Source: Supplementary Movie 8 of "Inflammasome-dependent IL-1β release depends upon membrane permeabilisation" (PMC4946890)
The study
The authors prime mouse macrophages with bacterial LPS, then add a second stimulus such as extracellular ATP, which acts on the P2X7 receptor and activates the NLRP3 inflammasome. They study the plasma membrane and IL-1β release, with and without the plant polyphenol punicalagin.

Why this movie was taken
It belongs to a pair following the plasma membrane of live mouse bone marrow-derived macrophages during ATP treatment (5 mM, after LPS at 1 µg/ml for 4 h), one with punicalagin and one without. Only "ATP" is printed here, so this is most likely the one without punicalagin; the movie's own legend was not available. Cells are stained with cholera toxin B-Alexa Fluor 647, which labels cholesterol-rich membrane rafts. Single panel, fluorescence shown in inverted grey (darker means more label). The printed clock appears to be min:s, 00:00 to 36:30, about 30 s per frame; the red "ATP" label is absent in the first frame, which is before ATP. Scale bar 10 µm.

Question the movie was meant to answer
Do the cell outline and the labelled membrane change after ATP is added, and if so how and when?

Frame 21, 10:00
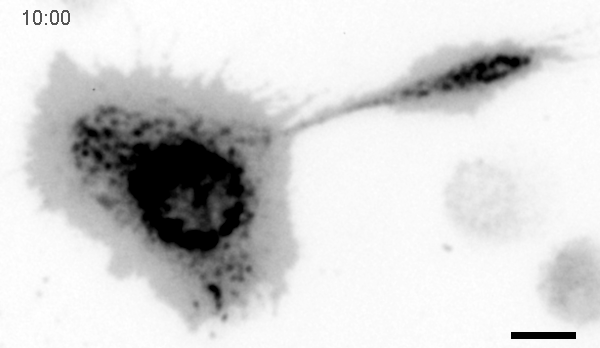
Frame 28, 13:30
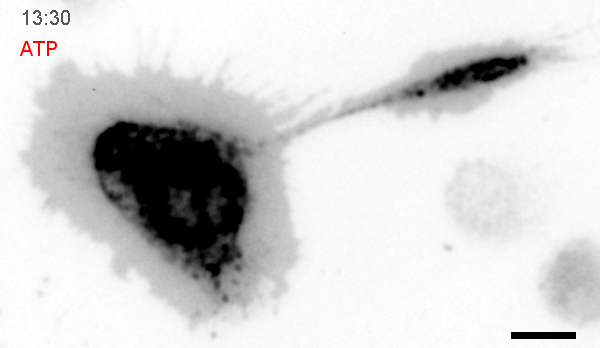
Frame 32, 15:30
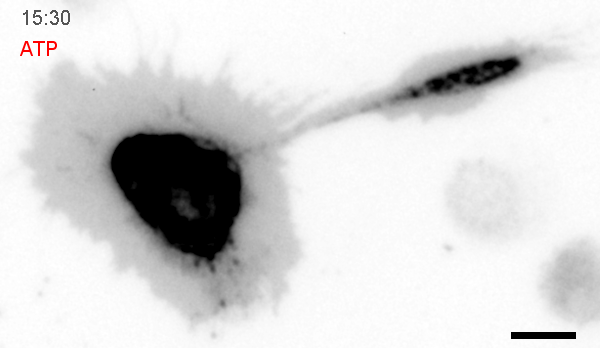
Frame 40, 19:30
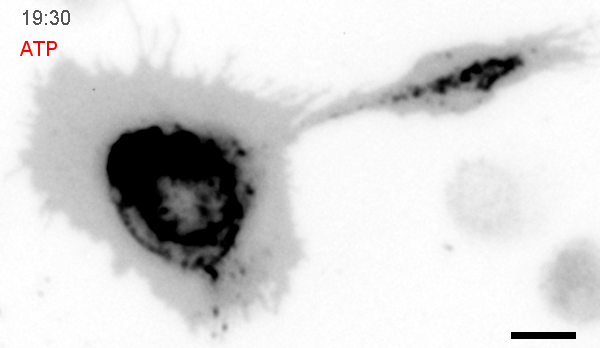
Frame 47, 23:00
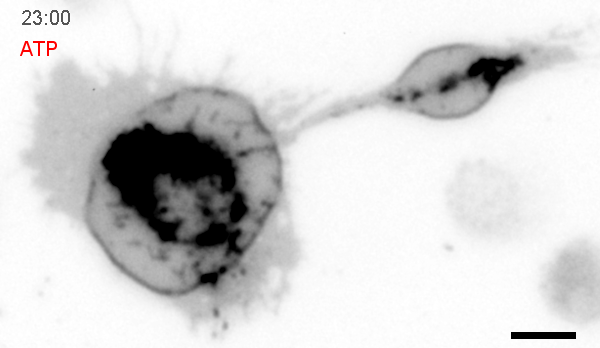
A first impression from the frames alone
The cell body contracts for several minutes before it balloons, while the lamella stays attached. Seen: about one to two minutes after the ATP label appears, the raft-positive compartments crowd toward the nucleus and the body border becomes taut. The body loses about a quarter of its area by 15:30, relaxes from about 16:00, and throws out bulges from 20:00. The lamella footprint persists through the contraction. Established: P2X7 can signal to Rho-family proteins, and water entry or pores can swell macrophages. Inference: an early contractile state and a later swelling state are separable. Contraction might also load the cortex so that it later tears from the membrane, making it a cause of the ballooning and not only a prelude. The background asks only whether the outline changes, so an ordered two-phase response adds something.

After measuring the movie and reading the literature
Macrophage body draws inward before ballooning after ATP
In one of two mouse macrophages in this movie, the thick central part pulls in for about three minutes after ATP while its thin skirt stays flat on the glass, and only afterwards does the cell blow up like a balloon; its neighbour balloons without a clear pull-in.

One of two macrophages in this movie contracts before it balloons; the other does not, and neither do two ATP-treated cells in Movie 4. No vehicle control, reporter or inhibitor is available, so the cause is untested.

The sequence in the large cell is real. The ATP label appears at 11:30. The thick-zone area leaves its baseline by 13:00 and reaches a minimum at 16:00, 22-36% lower depending on threshold. Kymographs show the edge travelling in and then out again. The upper-left border moves 43 px, about 6.6 µm. The lamella keeps its footprint to about 1%. Drift is under half a pixel.

Some measurements limit this. There is no sharp body border before frame 28, and one ridge was already moving inward before ATP. The darkest core grows while the mid-grey periphery empties, as clustering of internal compartments would also give. The core is saturated, so volume cannot be measured. Fine contrast shows small focus changes before ATP and near the minimum; they are too small and too mistimed to make a 43 px edge movement, but they weaken any intensity argument.

I infer that cytoplasm is gathered inward and thickens: the vacated lamella lightens, darker label covers the nucleus, and the same outline later becomes the balloon edge. Actomyosin or calcium is plausible but unmeasured.

The idea that contraction causes ballooning goes beyond the evidence. The neighbour balloons at about the same time with only mild crowding. Movie 4 cells, immortalised and already rounded, enlarge straight after ATP. The side that contracted most balloons least. Contraction is therefore not required, though those cells differ in shape or type. With punicalagin plus ATP neither contraction nor ballooning is clear by eye, and the intensity measure is confounded.

The paper's Figure 7c uses this cell but shows only 00:00 and 32:00; the passages read describe bleb formation. I did not open Figure 3g, which shows Movies 4 and 5, as an image. The paper reports that actin dynamics are not needed for IL-1beta release, so this phase may matter little to its main question.

The nearest opened work shows macrophages contracting through myosin II before spreading after LPS/IFN-gamma, and a minutes-long actin reset after ATP in other cells. A pyroptosis staging study reports swelling without a prior contraction in the passages read. What is left as new is the minute-scale order in one cell: a real but single example of a familiar kind, worth a control experiment.

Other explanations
1. Endomembrane clustering with little movement of the upper cell surface, about 25%. For: label largely internal and saturated, dark core grows as the periphery empties, border diffuse before frame 28, neighbour shows crowding without border change. Against: smooth crisp outline from frame 28 that later moves out as the balloon edge, and lightening of the vacated zone.
2. True volume decrease by K+/Cl- loss before swelling, about 10%. For: timing fits ATP-gated ion efflux (established knowledge). Against: nuclear region darkens; no volume marker, so not excluded.
3. Response to fluid addition as such, or focus, about 5%. For: no vehicle movie; small focus changes measured. Against: kymograph edge moves up to 43 px smoothly over 8 frames with a stable footprint; two additions in Movie 9 give no contraction by eye, though punicalagin may itself block it.

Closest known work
Nearest opened: PMC9180445: LPS/IFN-gamma makes macrophages contract, with perinuclear actomyosin, blocked by blebbistatin, then spread. Same: two-phase macrophage response starting with contraction. Differs: stimulus, tens of minutes to hours, then spreading not ballooning, height unchanged.
PMC5140269 (opened): ATP or calcium gives a transient perinuclear actin reset with cortical actin loss within about a minute, reversed in minutes. Same: fast, transient, perinuclear. Differs: other cell types shown; no later ballooning in the passages read.
PMC5682879 (opened): ordered stages of macrophage pyroptosis; pores, arrest of movement and swelling; rounding and shrinking reported only in Gsdmd-/- cells. Differs: RodTox stimulus, no contraction before swelling in the passages read.
PMC9570466 (opened): P2X7 agonist on astrocytes; area increases. PMC11310477 (opened): centrosome loss in pyroptosis; no contraction in the passages read.
Older P2X7-Rho/ROCK blebbing papers are a lead from memory; the searches did not retrieve them. Left as new: only the minute-scale order, contraction then ballooning, in one ATP-treated spread macrophage.

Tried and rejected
Automatic border tracking failed at 45, 180 and 270 deg by jumping to internal edges, and at 90 deg gave little movement (88.5 to 82.5 px). Radius of gyration of the darkest 15% did not fall until after frame 27 and is affected by saturation; the weighted radius fell from about 70 to 60 px. Fixed-threshold footprint fell 4% (47.5k to 45.6k), attributed to lamella lightening because a half-level edge stayed flat. In Movie 9 dark area rises rather than falls after ATP, but with a brightness step, so it is not a clean negative. Movie 1 seen only as a montage.

